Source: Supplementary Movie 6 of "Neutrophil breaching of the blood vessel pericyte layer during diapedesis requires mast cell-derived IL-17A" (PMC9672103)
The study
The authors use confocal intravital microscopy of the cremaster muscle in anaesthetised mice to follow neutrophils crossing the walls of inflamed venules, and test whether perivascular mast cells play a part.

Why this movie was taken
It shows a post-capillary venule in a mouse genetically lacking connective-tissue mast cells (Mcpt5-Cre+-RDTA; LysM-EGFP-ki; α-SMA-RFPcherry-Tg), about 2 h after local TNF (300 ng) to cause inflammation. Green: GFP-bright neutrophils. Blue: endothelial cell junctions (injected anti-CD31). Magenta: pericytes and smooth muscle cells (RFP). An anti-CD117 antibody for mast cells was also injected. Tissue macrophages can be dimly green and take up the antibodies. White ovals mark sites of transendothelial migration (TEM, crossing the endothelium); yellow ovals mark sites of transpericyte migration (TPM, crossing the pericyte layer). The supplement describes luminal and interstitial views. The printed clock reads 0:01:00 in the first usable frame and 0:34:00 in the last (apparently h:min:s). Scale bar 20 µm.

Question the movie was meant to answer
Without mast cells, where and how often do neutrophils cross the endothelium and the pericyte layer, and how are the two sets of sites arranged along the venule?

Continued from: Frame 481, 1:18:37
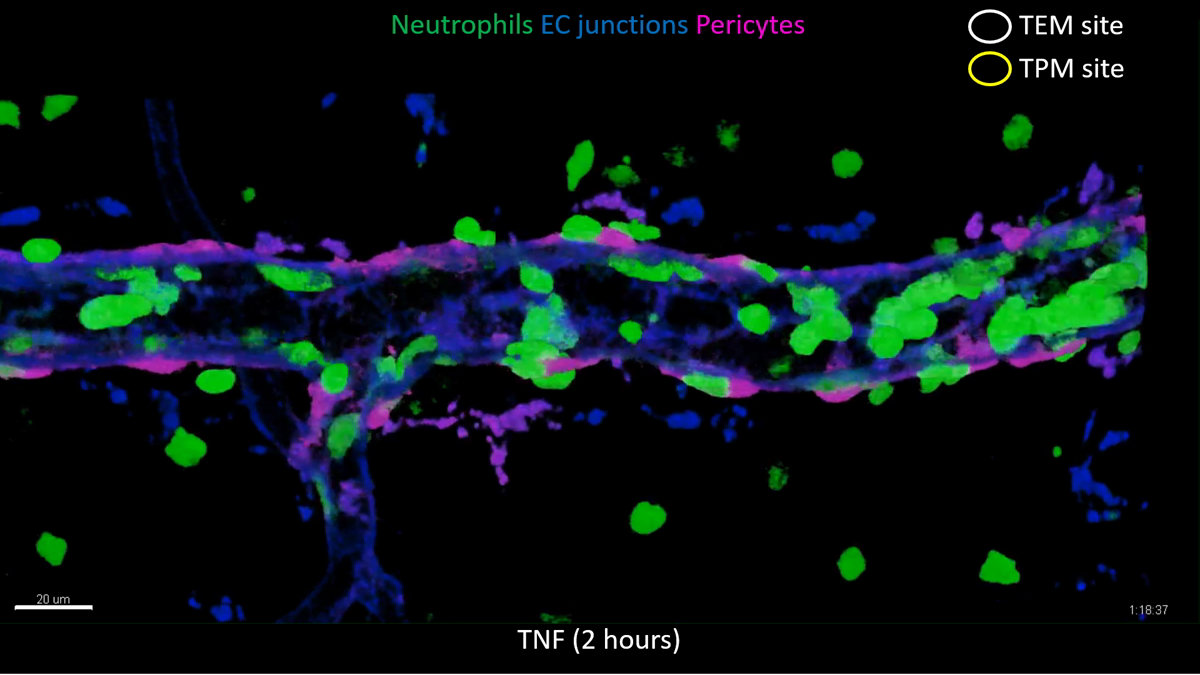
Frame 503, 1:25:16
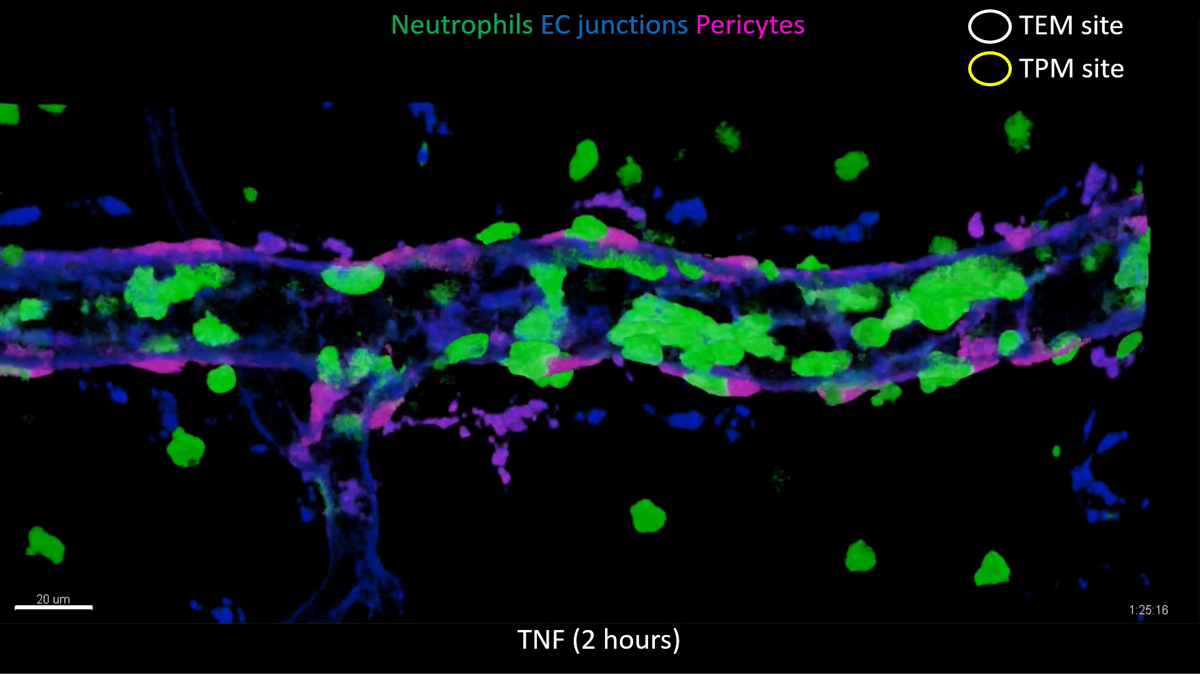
Neutrophils outside the pericytes are still crawling along the venule rather than leaving it, and their directions differ. On the wall opposite the branch, one outer-face neutrophil elongates by 1:20:50 and slides about 7 µm by 1:22:19, then stops. Another, before the branch, moves a similar distance the other way and reaches the edge of the field; it has crept about 35 µm in one direction since roughly 0:37, so abluminal crawling can be persistent for a single cell even though cells share no direction.

The neutrophil at the far edge of the repeatedly used pericyte remains through 1:21:34, is partly lost at 1:22:19 and is only a faint trace in place at 1:23:03. It does not reach the tissue and has probably sunk out of the imaged depth. The branch-side bulb remains attached.

In the lumen, masses beyond the branch form by 1:20:50, loosen by 1:23:03 and rebuild by 1:25:16. Elongated neutrophils fill the branch mouth at 1:20:50, mostly clear by 1:23:03, and a smaller group then collects there. The ragged-edged neutrophil and cross-vessel band outlast these cycles, so their hold is unusually firm, but no TEM is resolved and no ovals appear.

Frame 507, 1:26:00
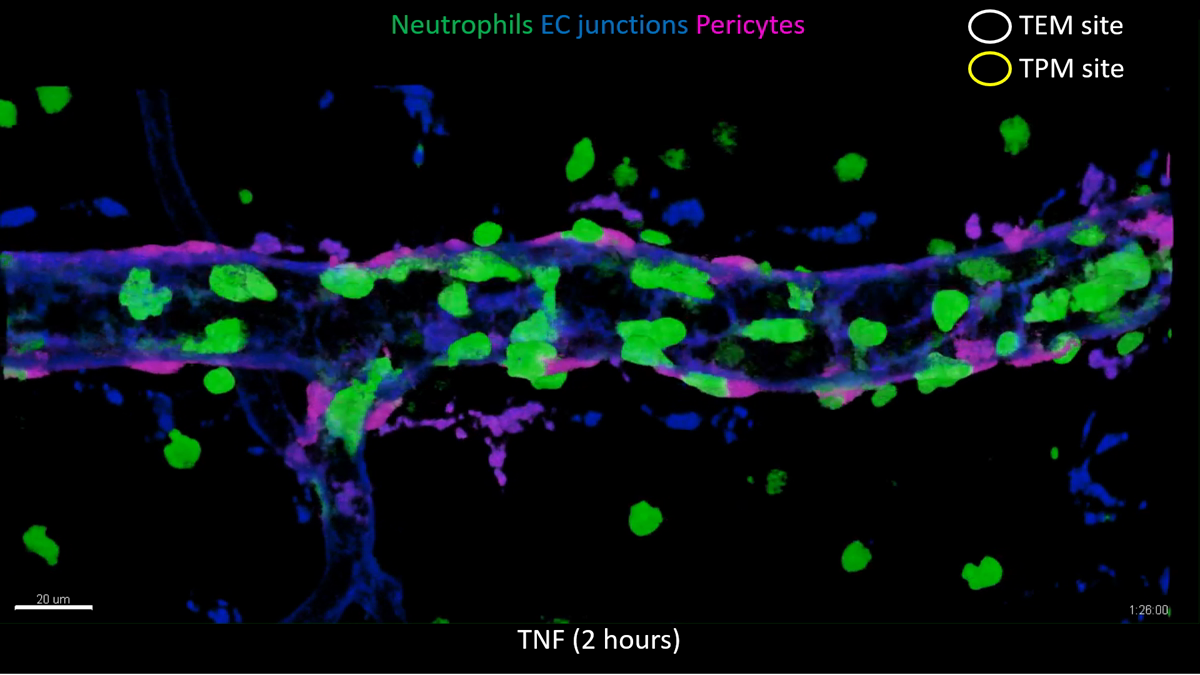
Neutrophils in the lumen reshuffle within 44 s while those lodged in the wall hold their places, so fast exchange and slow exit continue side by side. The two masses beyond the side branch resolve into separate rounded or elongated cells, and a new group gathers at the far end. This is too quick for emigration and fits weak, reversible adhesion under flow. An elongated neutrophil again fills the branch mouth, while the ragged-edged neutrophil and the cross-vessel band persist.

Outside the pericytes, a neutrophil reappears at the far edge of the repeatedly used pericyte. Faint tissue neutrophils also become clearer at the same moment, so a small depth shift probably brought it back into view. That favours its earlier loss being departure from the imaged volume rather than withdrawal, though a fresh TPM is possible. A branch-side outer-face neutrophil rounds up without leaving, and a tissue neutrophil becomes two-lobed, showing it remains motile. No ovals appear, and TEM stays unresolved.

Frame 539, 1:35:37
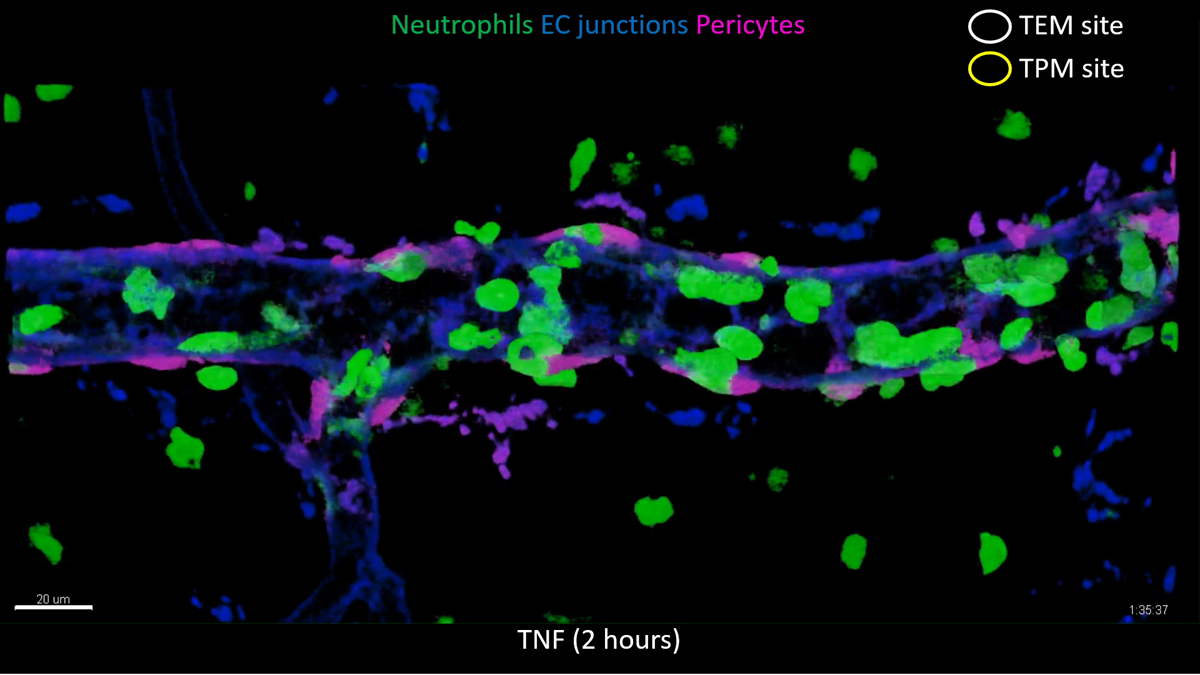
A neutrophil toward the far end of the branch-side wall is now trying to cross the pericyte layer. A strip of RFP overlies it at a pericyte edge at 1:26:00 and retreats as it angles outward; it has a lobe by 1:32:40 and is clearly two-lobed, with one lobe bulging outside, at 1:35:37. This fits TPM after a long wait in a narrow gap, though a small rotation around the pericyte could look similar. The older branch-side bulb has not moved.

On the opposite wall, an elongated neutrophil appears on the outer face at 1:28:13 and dims by 1:30:27; a small bulb about 15 µm away at a pericyte edge is present throughout, so these are two cells.

Just beyond the branch, a CD31-blended neutrophil creeps steadily along that wall, some 10–12 µm by 1:35:37. RFP overlies its edge and it gains a trailing tail, so it may be crawling within the wall beneath the endothelium, although luminal crawling is possible.

Luminal neutrophils clear the branch mouth by 1:28:13, and large masses beyond the branch form after 1:33:24. The ragged-edged neutrophil and cross-vessel band persist. One tissue neutrophil becomes crescent-shaped with little displacement. No ovals appear, and TEM remains unresolved.

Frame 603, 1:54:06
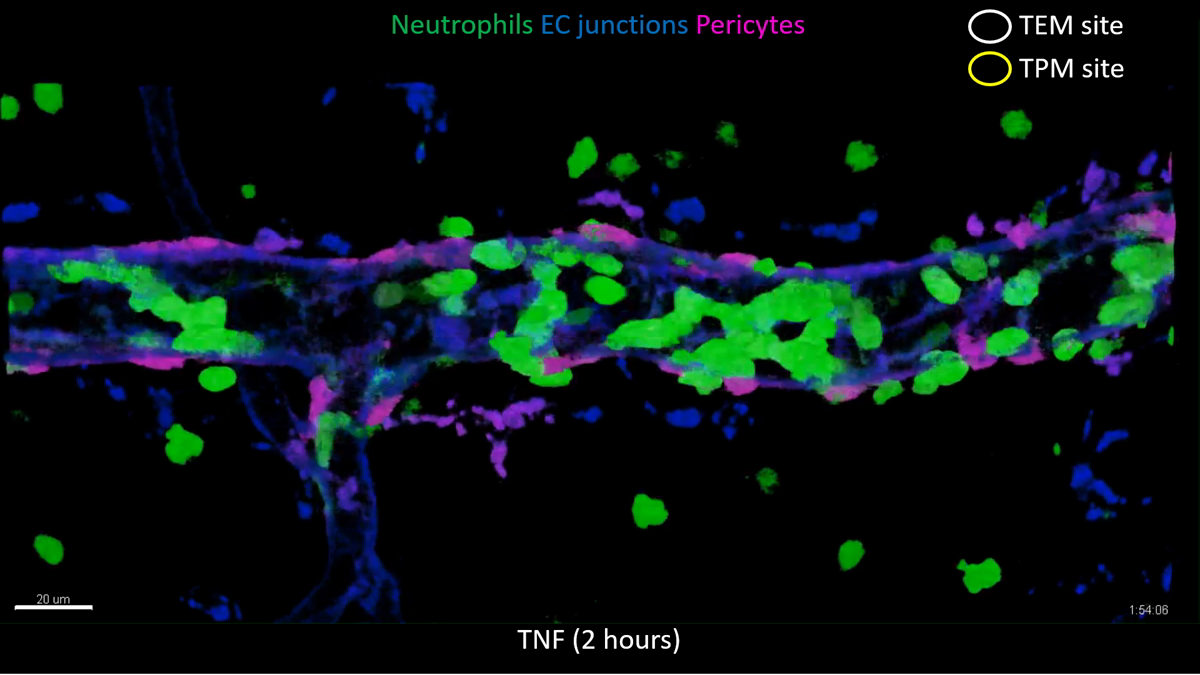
The venule now shows two neutrophils settling against its wall. One, rounded beside CD31-rich junctions beyond the side branch, has kept its place since about 1:26 and stays to 1:54:06, while neighbours clear by 1:42:16–1:51:08 and a dense luminal mass builds within the last three minutes. Strong integrin-mediated arrest probably holds it; being next to a junction makes it a candidate for TEM, but no passage is seen. The other is the CD31-blended neutrophil creeping along the opposite wall: it stops at 1:42:16, about 35 µm from where it was at 1:25 (some 2 µm per minute), and stays to 1:54:06. It may have crawled beneath the endothelium to an unopened gap. The cross-vessel band also persists.

Outside, progress remains slow. The small bulb at a pericyte edge opposite the branch stays throughout. On the branch-side wall, the attached neutrophils change shape without leaving. The far-end neutrophil draws its lobe back by 1:38:34 and stays rounded at the pericyte edge, so its crossing stalled or reversed.

A tissue neutrophil extends lobes and creeps about 6 µm away from the venule, mostly after 1:44:29, showing slow interstitial migration without mast cells. No ovals appear.

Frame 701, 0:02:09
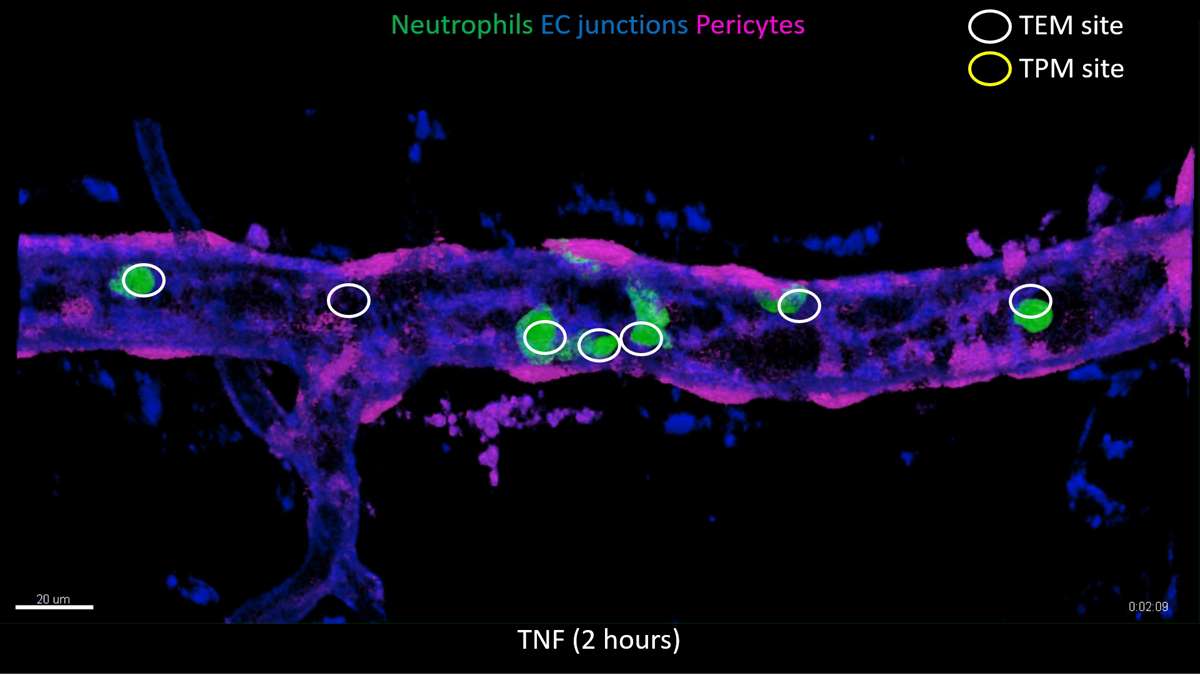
The venule wall is now shown to offer neutrophils several endothelial exit points even without connective-tissue mast cells. The clock has returned to 0:01:00 and the first neutrophils lie exactly where they did at the start, so the same recording is being shown again with most neutrophils removed; the emptied lumen and tissue are not a biological response, and the remaining cells are probably those selected for their crossing.

Seven TEM sites are marked over about 230 µm. Three lie within some 25 µm near the branch-side wall beyond the side branch, while the other four are roughly 40–60 µm apart. Exit is therefore dispersed with one local cluster, perhaps where junctions loosen more easily or adhesion and chemokine cues are stronger.

By 0:02:09, neutrophils newly appear at the middle site of the cluster and beside the far-end site, while the site near the branch is still empty. The ovals therefore mark places, not simultaneous crossings. One neutrophil at the cluster trails a CD31-blended extension, possibly a body partly in the endothelium, but no full passage is seen. No TPM site is marked yet.

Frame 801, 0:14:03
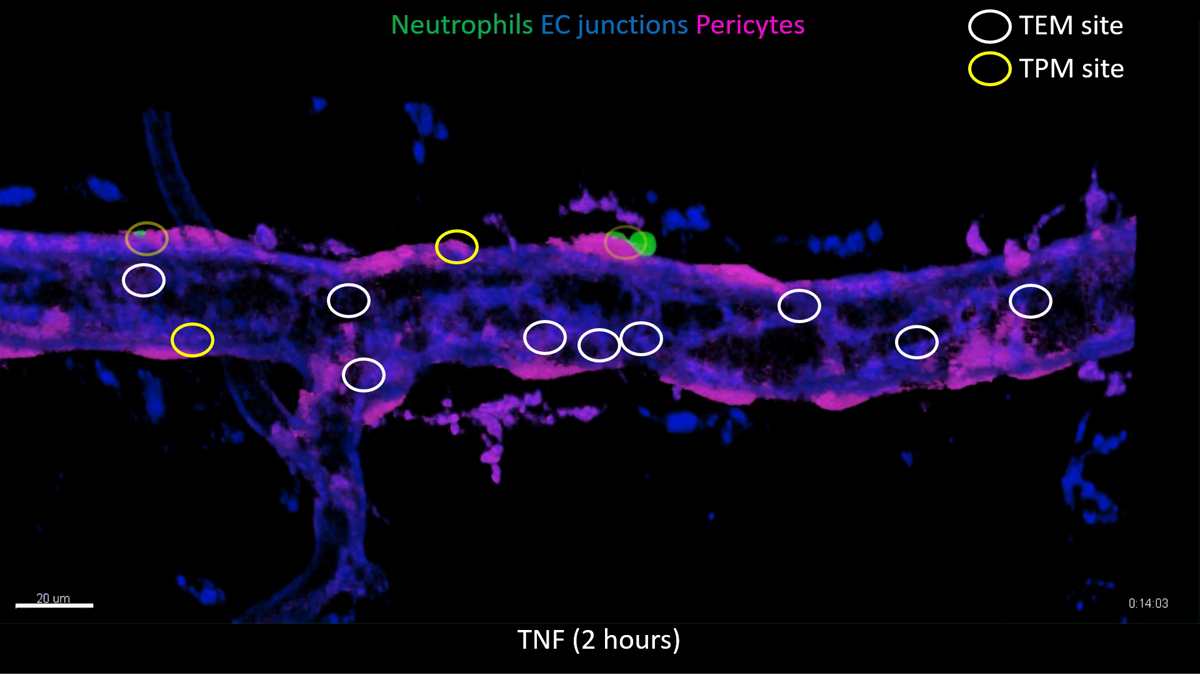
Neutrophils are now passing through the wall in two steps, and the two sets of sites mostly do not coincide. At the far-end TEM site, a neutrophil becomes irregular, then two-lobed. By 0:11:59 one end is overlaid by CD31 signal while the other lobe is still bright, as expected of a cell halfway through the endothelium. The branch-mouth cell blends with CD31 too.

At the opposite end, a neutrophil at a TEM site blends with CD31 by 0:06:01. About 20 µm away, GFP that blends with CD31 lies by the branch-side wall at 0:07:12, and a small bulb emerges beside it at 0:08:06, where a TPM site is then marked. These are probably two cells: the neutrophil at the TEM site keeps its place, and the full view shows a separate CD31-blended neutrophil near the gap from the first minutes. On the other wall, a speck grows into an outer bulb by 0:10:11, supporting the earlier inferred crossing there; a third neutrophil emerges at a pericyte's far edge by 0:14:03.

Nine TEM and four TPM sites are now marked. The three-site TEM cluster remains, but TPM sites are scattered. Disappearance from this display does not mean departure: in the full view the neutrophil at the pre-branch TEM site and the bulb on the branch-side wall stay in place after they vanish here.

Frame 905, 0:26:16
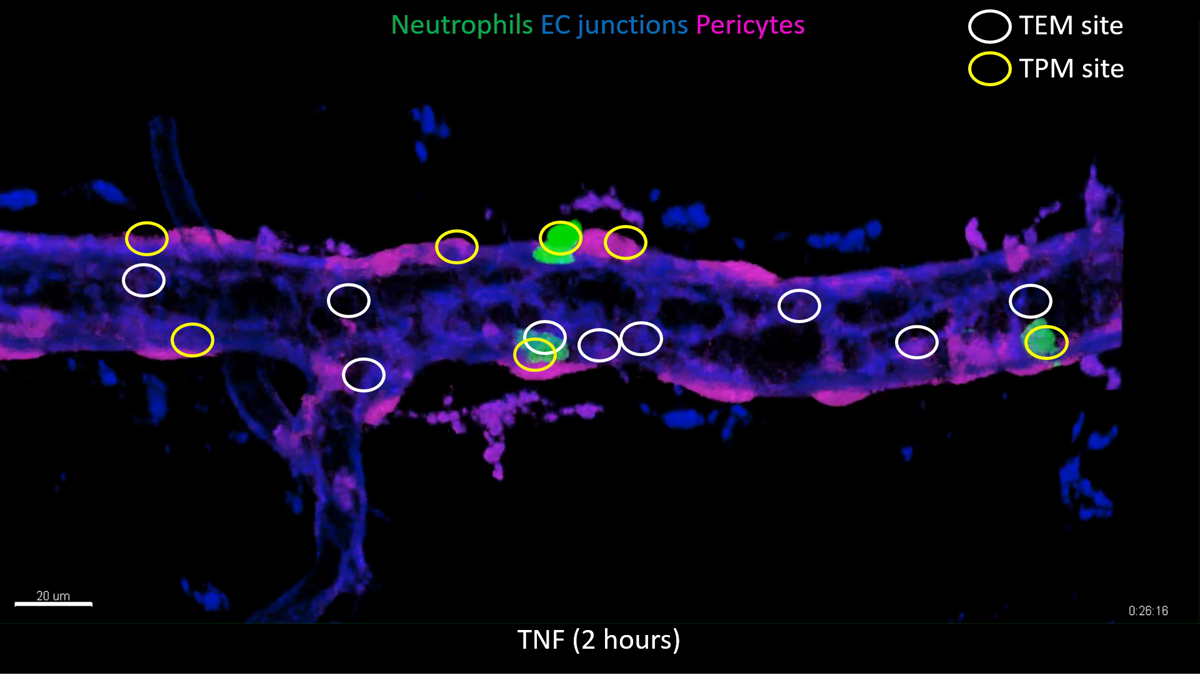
Neutrophils are now crossing the pericyte layer at more places, and one pericyte has exit points on both sides. Opposite the branch, a neutrophil stays bulged at this pericyte's far edge through 0:18:13; it is then removed from this display, because in the full view it is still bulged there at 0:20–0:22. At the near edge, another lies flattened in the wall by 0:22:05 and has a rounded lobe outside by 0:23:17. By 0:26:16 the outer lobe has grown and the inner part shrunk, as expected of a body squeezing through a narrow gap. These two marked TPM sites lie about 17 µm apart, supporting the earlier idea of repeated use.

A CD31-blended neutrophil is shown again at a TEM site beyond this pericyte from 0:22:05 to 0:25:04, after none was shown there since 0:05:43, so one endothelial site may serve more than one crossing.

Seven TPM sites now accompany nine TEM sites. A neutrophil blended with CD31 spans a clustered TEM site and a new TPM site about 5 µm away, and the far-end pair is about 12 µm apart. The earlier statement that the two sets mostly do not coincide needs this limit: some neutrophils probably crawl little beneath the endothelium, although projection may hide depth.

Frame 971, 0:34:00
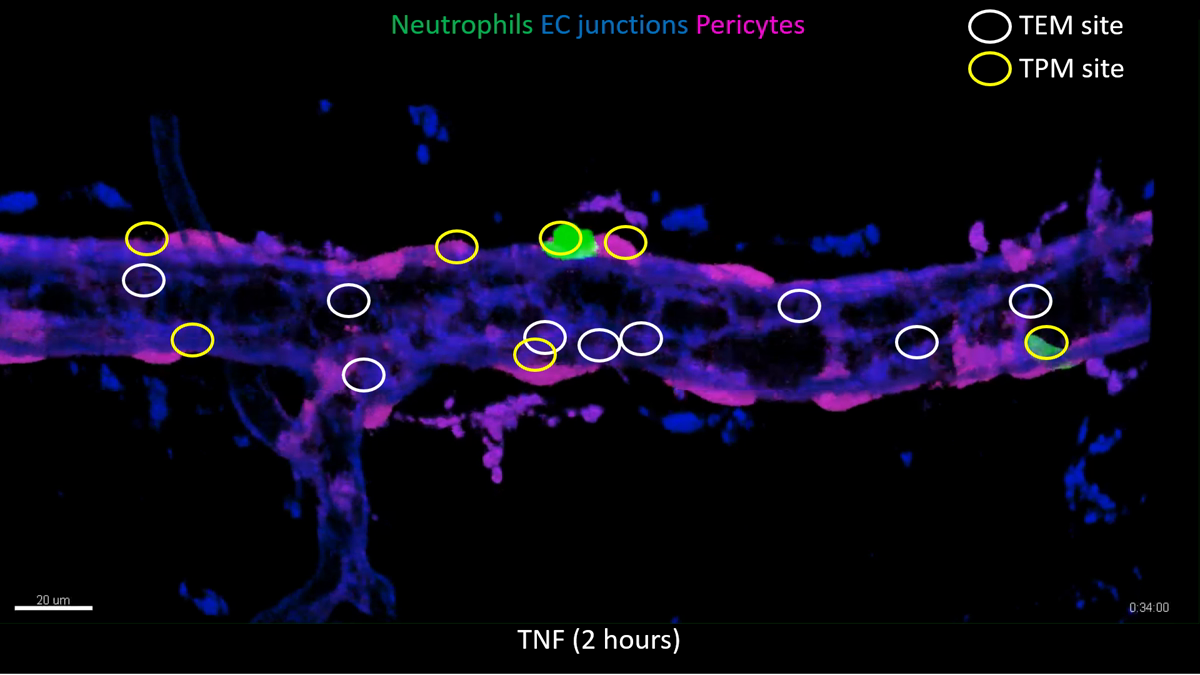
Neutrophils are finishing or retrying pericyte crossings at existing sites; no new ones are marked, leaving nine TEM and seven TPM sites. Opposite the branch, the neutrophil at the pericyte's near edge first extends outward as its wall-embedded part shrinks, leaving a small outer body by 0:29:50. GFP then refills the wall and gap by 0:31:01, the outer lobe also enlarges by 0:32:13, and the whole flattens along the wall by 0:34:00. Because the inner and outer parts grow together, a backward slide alone does not explain this; a follower probably joined at the same gap, unless hidden volume came back into view. Either way the exit is permissive but slow.

The far-end neutrophil draws in its inner extension and becomes a wedge against the outer wall, but is not released. The clustered-site neutrophil is absent at 0:34:00, but the full view still holds a CD31-blended cell at that spot seconds later, so it was removed from display rather than released.

Without connective-tissue mast cells, both barriers are still crossed along the venule, mostly at dispersed places, with one TEM cluster and one pericyte flanked by two exits. Whether mast cells alter this pattern requires the control.

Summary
In this inflamed venule, TNF-stimulated muscle captures neutrophils on the endothelium. Some then cross its CD31-rich junctions and squeeze through pericyte gaps. In the full view (0:01:00–1:54:06), luminal neutrophils exchange within minutes: crowds form and disperse, fitting mostly reversible adhesion. They cover about 44% of the vessel at 0:13:34 but only about a quarter after 1:05. A few cells, including a band across the vessel and a ragged-edged cell before the branch, hold their places much longer. Neutrophils bulge beside pericytes from about 0:08, and one probably enters the tissue by 0:08:24. Another transfers much of its volume outward between 0:41:39 and 0:55:42. Most that emerge then stay against the outer wall: one before the branch remains beside its gap from about 0:08 to the end. Tissue neutrophils mostly end within 4 µm of where they began.

The first 34 minutes are then shown again with selected neutrophils only. One cell is two-lobed across the CD31 layer by 0:11:59. Another shifts from wall to outer bulb by 0:26:16. Marked sites reach nine TEM and seven TPM by 0:26:16, with none added by 0:34:00.

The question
The movie answers this partly. Without connective-tissue mast cells, neutrophils still cross both layers, with nine TEM and seven TPM sites marked over about 33 minutes and some 300 µm of venule (0:02:09–0:34:00). TEM sites spread along the vessel, except three within about 25 µm. Three TPM sites lie about 5–12 µm from a TEM site; the other four are roughly 20–30 µm away, so the sets overlap only partly. Ovals mark places, so crossings per site cannot be counted reliably; one pericyte gap, and perhaps one TEM site, seems to be reused. Projection hides depth, and at least three selected cells dropped from display stay in place in the full view. In a companion movie of a venule with mast cells, eight of eleven TEM sites marked over 20 minutes lie more than 20 µm from a mast cell, so dispersed TEM does not require their absence. Another follows several neutrophils at a TPM hot spot beside a mast cell. These are chosen examples, not matched counts, so any effect of mast-cell loss still needs the matched control.

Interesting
1. One stretch of about 50 µm, beyond the branch, holds three TEM and four TPM sites, including two flanking one pericyte. It could be a locally permissive wall segment; in IL-1β-treated venules, segments preferred by neutrophils had larger pericyte gaps (PMC3448630). Confidence is low to moderate, given few sites in one venule. Mapping sites against ICAM-1, chemokines, basement-membrane laminins and macrophages in many venules would test this.

2. Neutrophils outside the pericytes linger and slide in differing directions, mostly 6–15 µm; one creeps about 35 µm over 48 minutes, then reaches the edge of the field. Leaving the wall may be a separate, slow step without a strong shared cue. Confidence is moderate, because tracks may exchange identities and some cells sink out of the imaged depth. Photoconverting single cells, then blocking integrins or chemokines, would test it; littermates with mast cells would show whether their loss matters.

3. Two CD31-blended groups outlast every luminal crowd, and both lie at marked TEM sites: the ragged-edged cell has held its spot since about 0:10, and the band's lower end stays occupied from 0:01:00 while its upper part joins from about 0:42. They may be neutrophils stalled beneath the endothelium. In other TNF-treated venules, CXCL1 blockade left sub-endothelial neutrophils stationary and retained (PMC6303217); mast-cell loss might do something similar. Resident GFP-positive macrophages or very firm luminal arrest are alternatives. Confidence is high for the persistence but low for the cause. Cross-sections with a basement-membrane label and a neutrophil-specific marker, in mice with and without mast cells, would separate these.

